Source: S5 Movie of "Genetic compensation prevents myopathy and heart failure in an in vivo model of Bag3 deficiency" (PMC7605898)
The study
Bag3 is a co-chaperone linked to heart and skeletal muscle disease in humans. The authors made a zebrafish line with a 19-nucleotide CRISPR/Cas9 deletion in bag3, and use morpholinos (antisense oligonucleotides injected at the one-cell stage) to knock down bag3 or other genes. They then examine heart and skeletal muscle structure and function.

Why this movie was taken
It belongs to the experiments in which a splice-blocking morpholino against bag2, another Bag family gene, was injected into embryos of different bag3 genotypes. This movie is of bag3+/+ and bag3+/- embryos given MO-bag2. It is a touch-evoked assay, done at 72 hours post fertilization: embryos are touched with a needle tip (the dark pointed object) and their movement is watched. Single transmitted-light view with no fluorescent marker. Two embryos are in the first frame; which genotype each one has is not labelled. The assay movies lasted 10-30 s; frame interval and scale are not given.

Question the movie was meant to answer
How do bag3+/+ and bag3+/- embryos injected with MO-bag2 respond, if at all, to a needle touch?

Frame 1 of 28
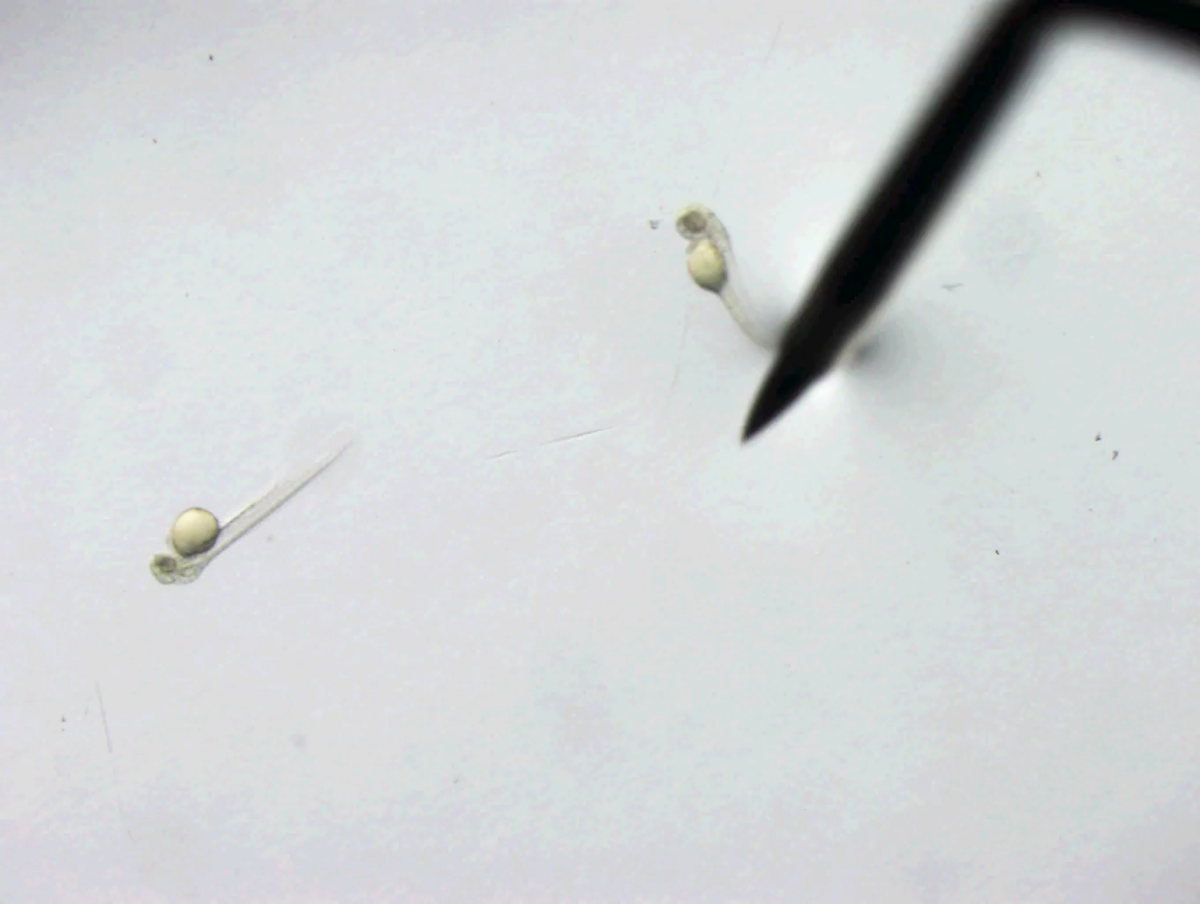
The system is the escape circuit of a 72-hour zebrafish embryo and the muscle it drives. In wild-type fish of this age, touch excites sensory neurons in the skin (Rohon-Beard cells in the trunk and tail, trigeminal neurons in the head). Hindbrain and spinal circuits then fire motor neurons, and fast muscle on one side contracts into a sharp bend, followed by alternating tail beats that carry the fish away. Each contraction loads sarcomeres and Z-discs, where Bag3 helps chaperones clear damaged proteins. The test here is whether embryos keeping one or two working bag3 copies still swim when Bag2 is knocked down; failure could lie in nerve or muscle, since the assay reads only the final movement.

Both embryos still carry a rounded yolk and have little dark pigment, even in the eyes, probably from a pigment blocker. The embryo away from the needle rests with its trunk and tail straight, so its axis has extended without gross curvature. The other has its trunk curving toward the needle, whose shaft hides the tail. That bend could be an active contraction, a push from the needle, a fixed body shape, or partly light bent by the water surface drawn up around the shaft, which shades the dish right beside the trunk. One frame cannot show whether contact has occurred.

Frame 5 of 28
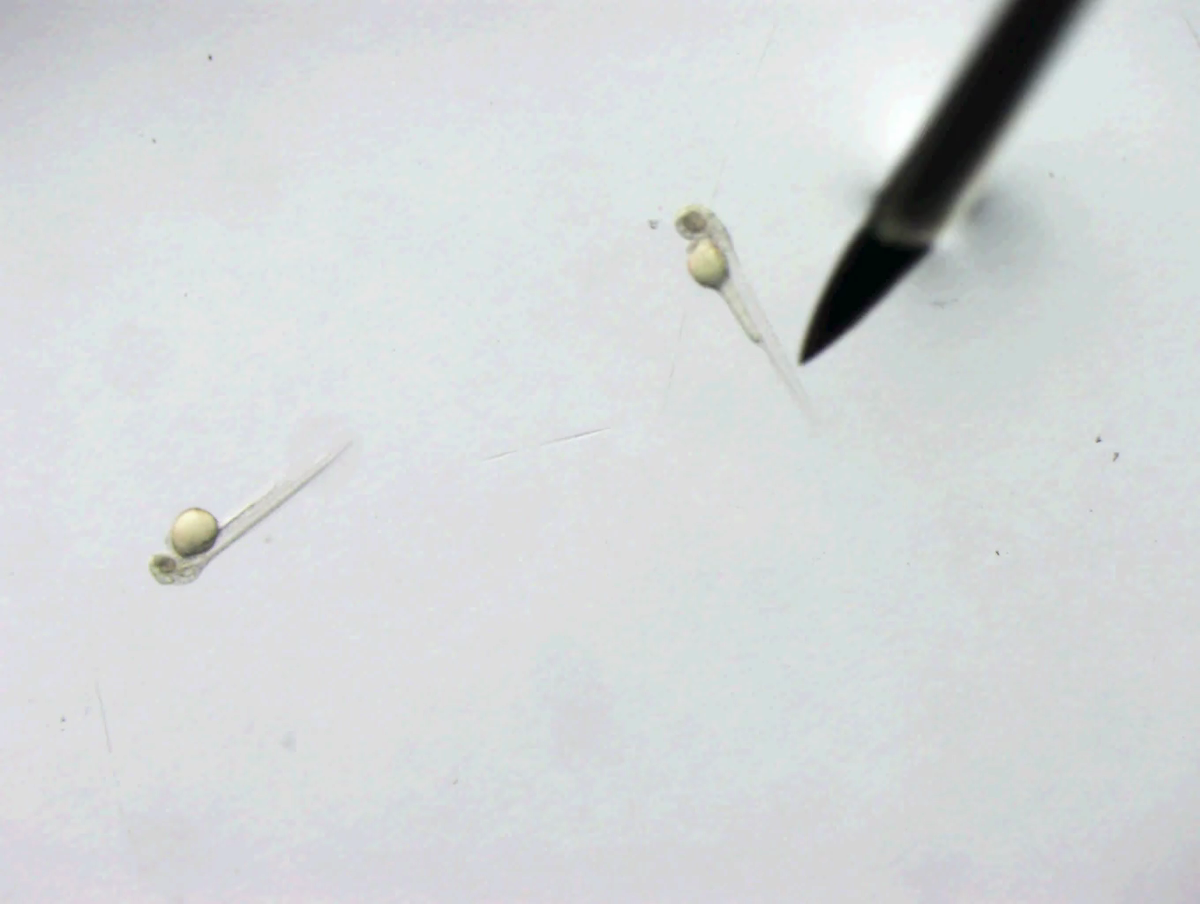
The touched embryo's trunk and tail have returned to a straight line, which rules out a fixed body curvature as the cause of the earlier bend. The tail appears straight as soon as the needle pulls back, early in the interval, while the head and yolk stay in place. Three explanations remain: the needle was pressing the tail aside and the stiff notochord sprang it back, axial muscle had contracted on one side and then relaxed, or the raised water around the shaft had bent the light from a trunk that was straighter than it looked. The close match to needle withdrawal fits recoil or refraction best, but does not exclude a twitch.

The needle tip then lies on or just beside the tail, yet no new bend and no swimming follow. A full escape would normally carry the fish away, so none is evident so far, though a quick flick could fall between frames, and actual skin contact is uncertain in this flat view. The lack of displacement therefore cannot yet be assigned to sensory, motor or muscle failure. The untouched embryo remains at rest.

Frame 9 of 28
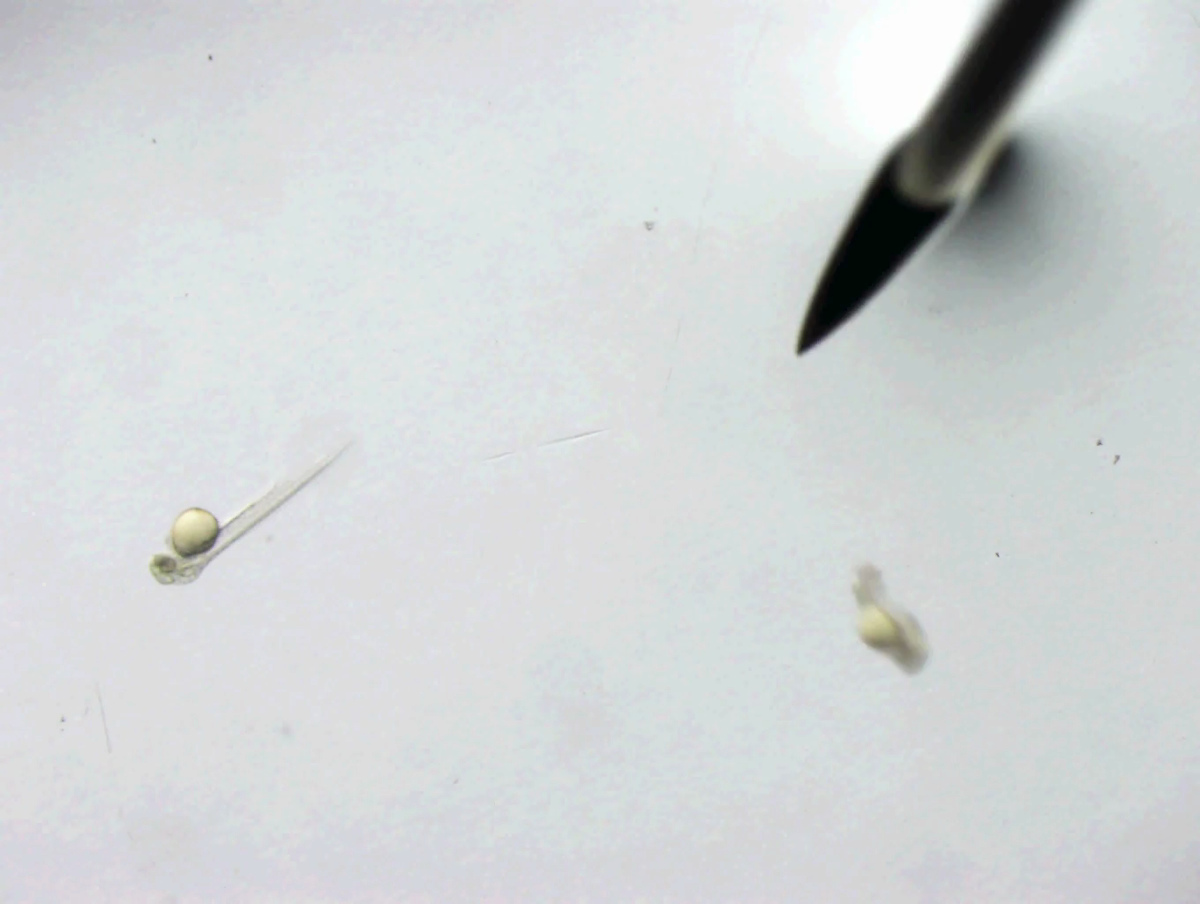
The touched embryo now escapes: its touch circuit has fired and its axial muscle is driving it away. One frame after the tip settles against the tail, the embryo has turned almost fully around and lies beyond the needle, head leading, with its body curved and blurred. It then keeps travelling headfirst, ending more than one and a half body lengths from its start. The needle barely moves, so a push cannot explain this. The turn implies a strong one-sided contraction, probably followed by alternating beats too fast to resolve; in the latest frame, head and tail are smeared around a sharper yolk, as expected if the body is still undulating. The steps are shortening, so the bout may be slowing.

The earlier absence of swimming therefore was not a failure of sensation, nerve or muscle; effective contact probably came later. With at least one working bag3 copy, this embryo can generate propulsive force despite MO-bag2, although knockdown efficiency is not visible here. The untouched embryo stays still.

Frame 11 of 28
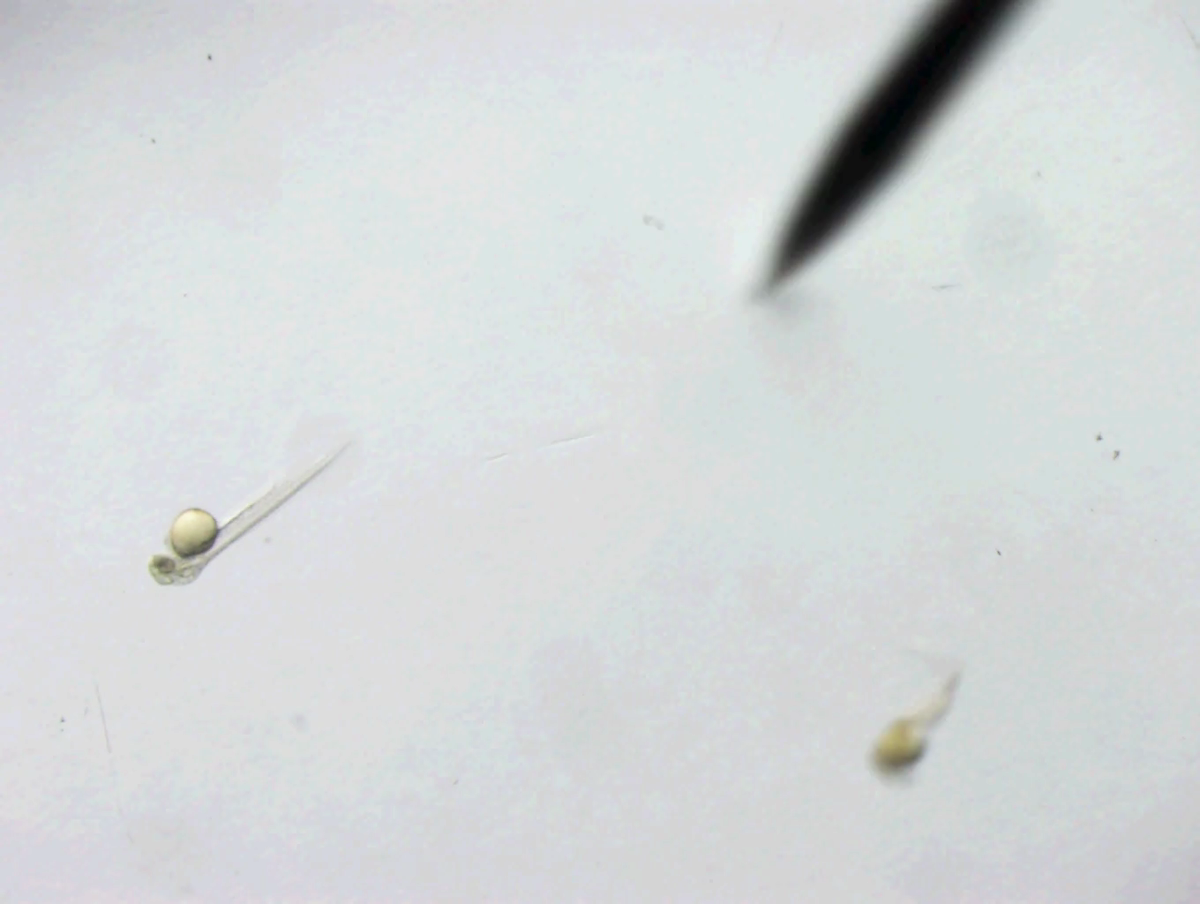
The touched embryo is still swimming, its spinal circuit continuing to drive the trunk muscle after the needle has moved away. It covers roughly another half body length, headfirst with the tail trailing. The second step is longer than the first, so my earlier suggestion that the bout was slowing was premature. The tail leaves faint traces on both sides of the body axis, which fits left and right muscle contracting in alternation; blending of successive video frames could add to the doubling, but the tail must still have occupied both positions.

In wild-type fish, spinal rhythm circuits with crossed inhibition sustain such beats after the first bend. Here, repeated propulsion shows that the muscle can contract and relax over several cycles, a harder demand than a single twitch. It does not show normal endurance or intact sarcomeres.

The other embryo remains still and has not been touched.

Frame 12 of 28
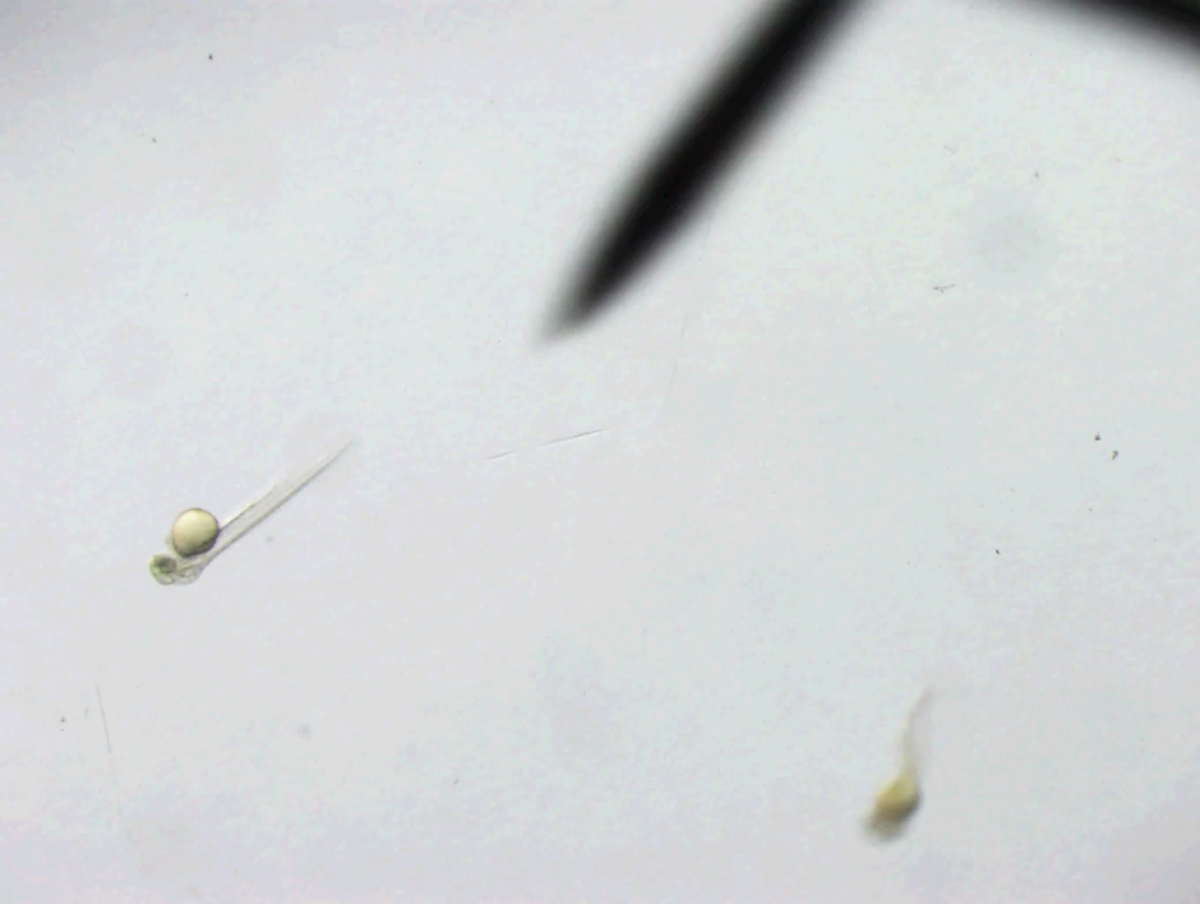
The touched embryo is still swimming on its own motor drive, with no needle near it. It advances headfirst by roughly a fifth to a quarter of a body length, and its axis swings slightly as it goes. The trunk and tail now form a shallow curve and the head and tail remain smeared, so the axial muscle is probably still bending the body from side to side, though single beats cannot be resolved. A passive glide after the last beat could account for part of the advance. In wild-type fish, a brief touch can trigger a bout that spinal circuits then sustain without further skin input, and this persistence fits that.

The needle has moved to within about a body length of the second embryo's tail. That embryo stays straight and still, so neither the approach nor its neighbour's swimming has visibly triggered its escape circuit. Its stillness is rest before a test, not a failed response.

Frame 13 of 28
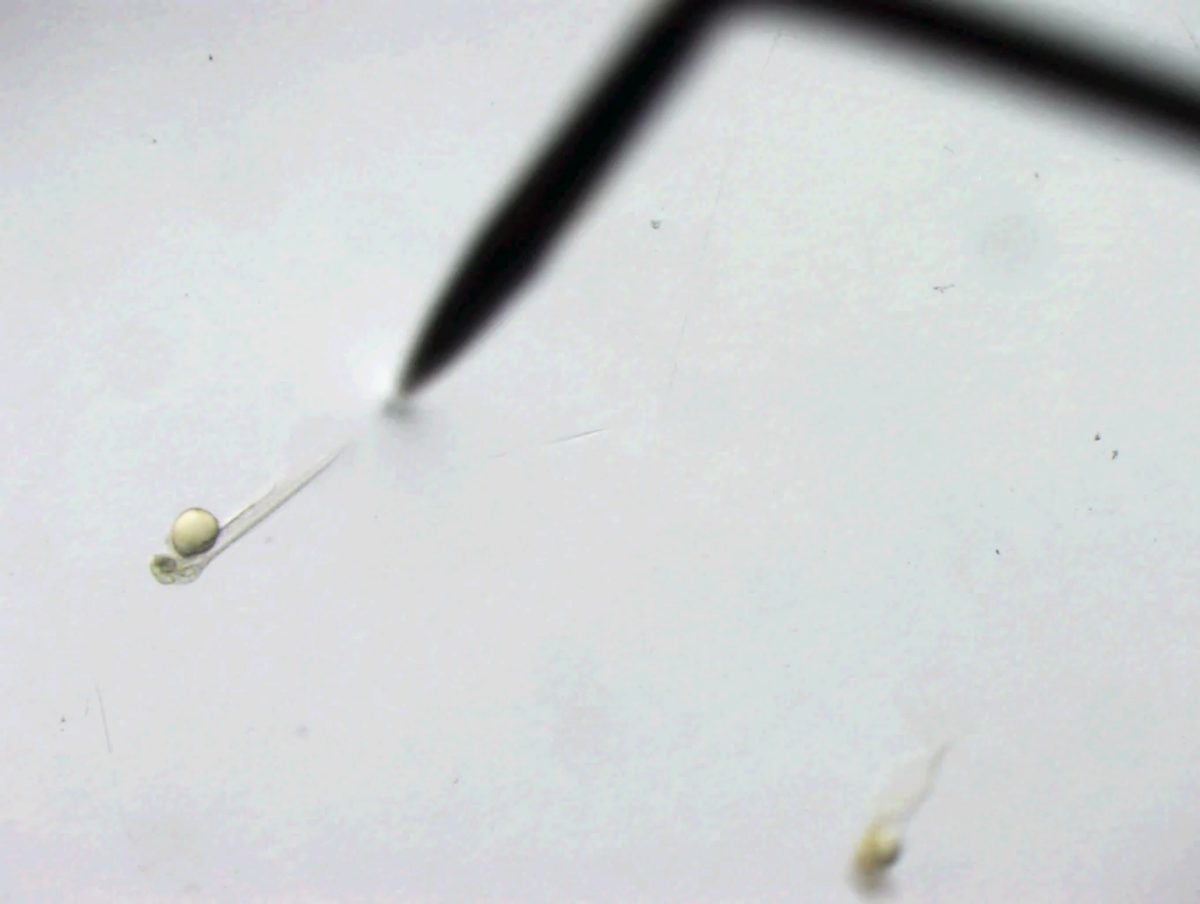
The touched embryo is still swimming, its spinal circuit and trunk muscle keeping the bout going well after the touch. It advances headfirst by about another quarter of a body length, much like the previous step, so the bout shows no clear sign of fading. The tail now angles further to one side and leaves a faint fan beside the trunk. A tail held still in a glide would not produce this, so active beating is the better explanation, although video blending may widen the fan and drift out of focus may add blur. Its muscle is therefore still cycling through contraction and relaxation, with its Z-discs loaded each time.

The needle has come within about a quarter of a body length of the second embryo's tail. Shading around the tip suggests it is meeting the water surface. The embryo stays straight and still, so any water disturbance has not visibly triggered an escape. Skin contact is not evident, so its touch response remains untested.

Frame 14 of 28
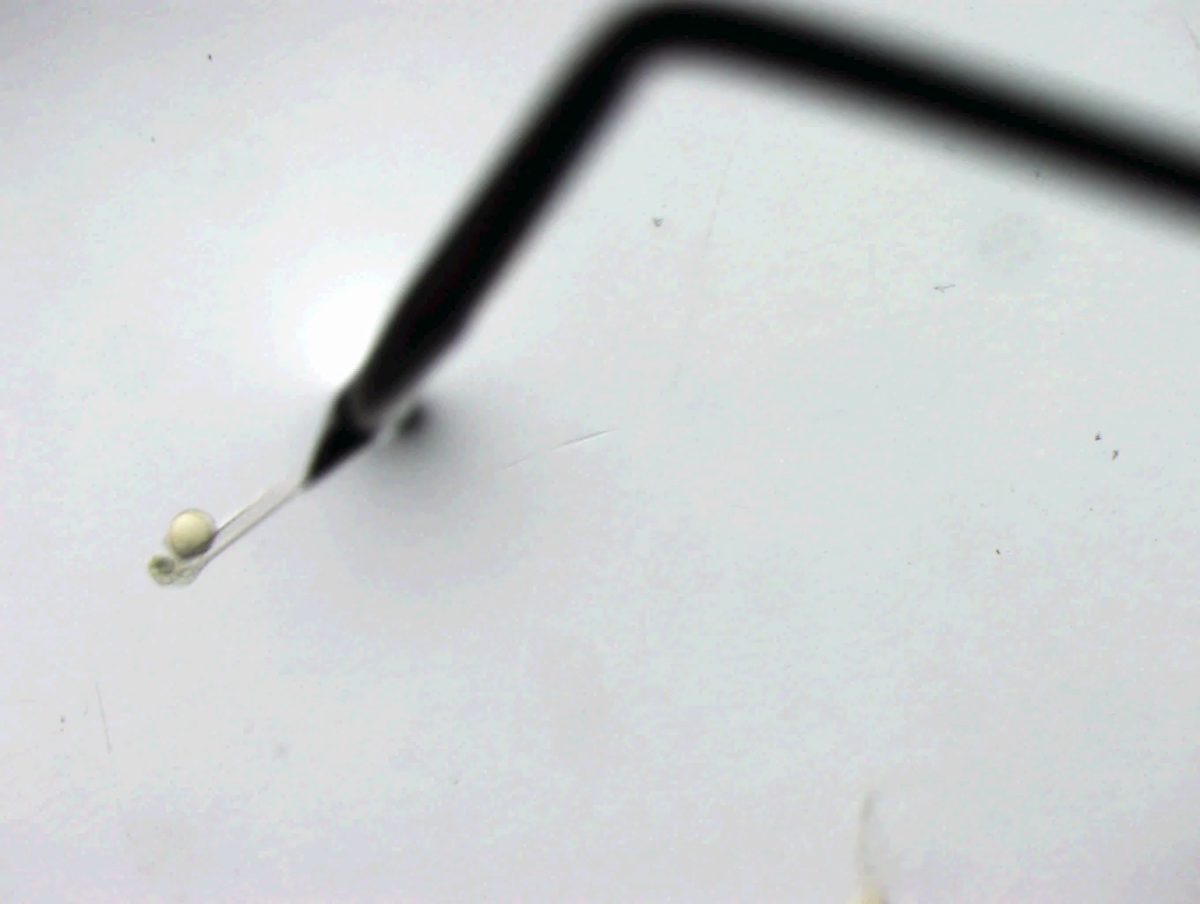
The first embryo is still swimming, its spinal rhythm outlasting the touch by many frames. It advances headfirst by about another quarter to a third of a body length, so that its head has left the view and only the trunk, tail and edge of the yolk remain. The tail has swung across from its previous angled position, with a faint fan still beside it. This supports alternating left and right contraction, although turning of the whole body could contribute to the swing.

The needle now enters the water and its tip overlies the end of the second embryo's tail, so its test is probably beginning. No bend or swimming is visible yet: trunk and tail stay straight. Head and yolk seem to shift by a percent or two of body length away from the needle, but marks on the dish nearby shift more, so the curved water surface around the needle probably makes this displacement and the embryo need not have been pushed. A flat view cannot confirm skin contact, and the response may simply not have started by this frame, so this stillness is not yet evidence of a sensory, motor or muscle defect.

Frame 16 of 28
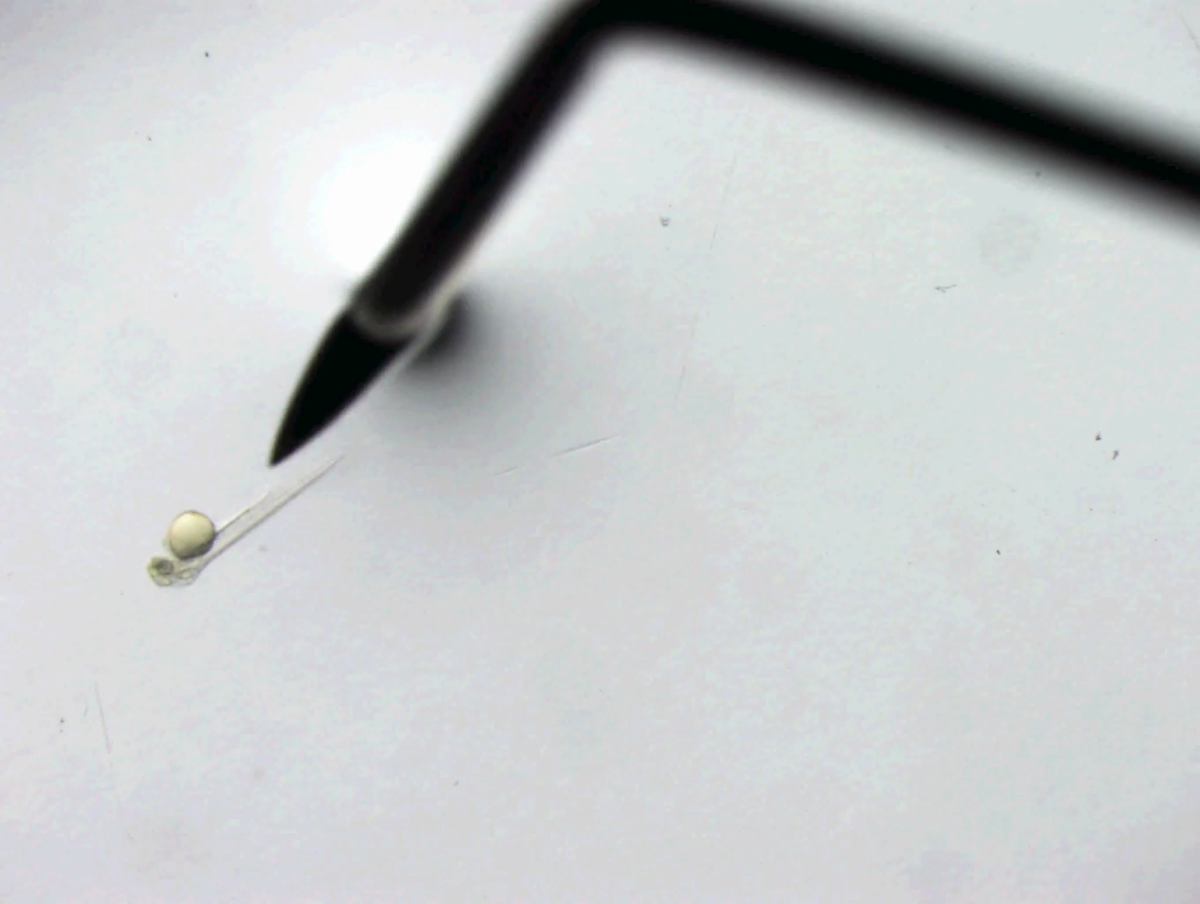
The second embryo stays at rest. Its trunk and tail remain straight, and its head and yolk hold their position while the needle tip first overlies the tail farther toward the trunk, then moves off to one side. The tail re-emerges in line with the body, neither pushed aside nor recoiling, so the needle probably passed above it and the skin sensory endings may not have been pressed enough to fire. A touch that failed to trigger the circuit, or a flick completed between frames, would look the same. The first embryo likewise stayed put under a nearby needle before escaping, so this stillness does not yet point to a nerve or muscle defect.

The first embryo completes its exit: only a trace of tail remains at the edge of the view one frame later, then none. Its bout was therefore still carrying it away when last visible, and where it ended cannot be measured here.

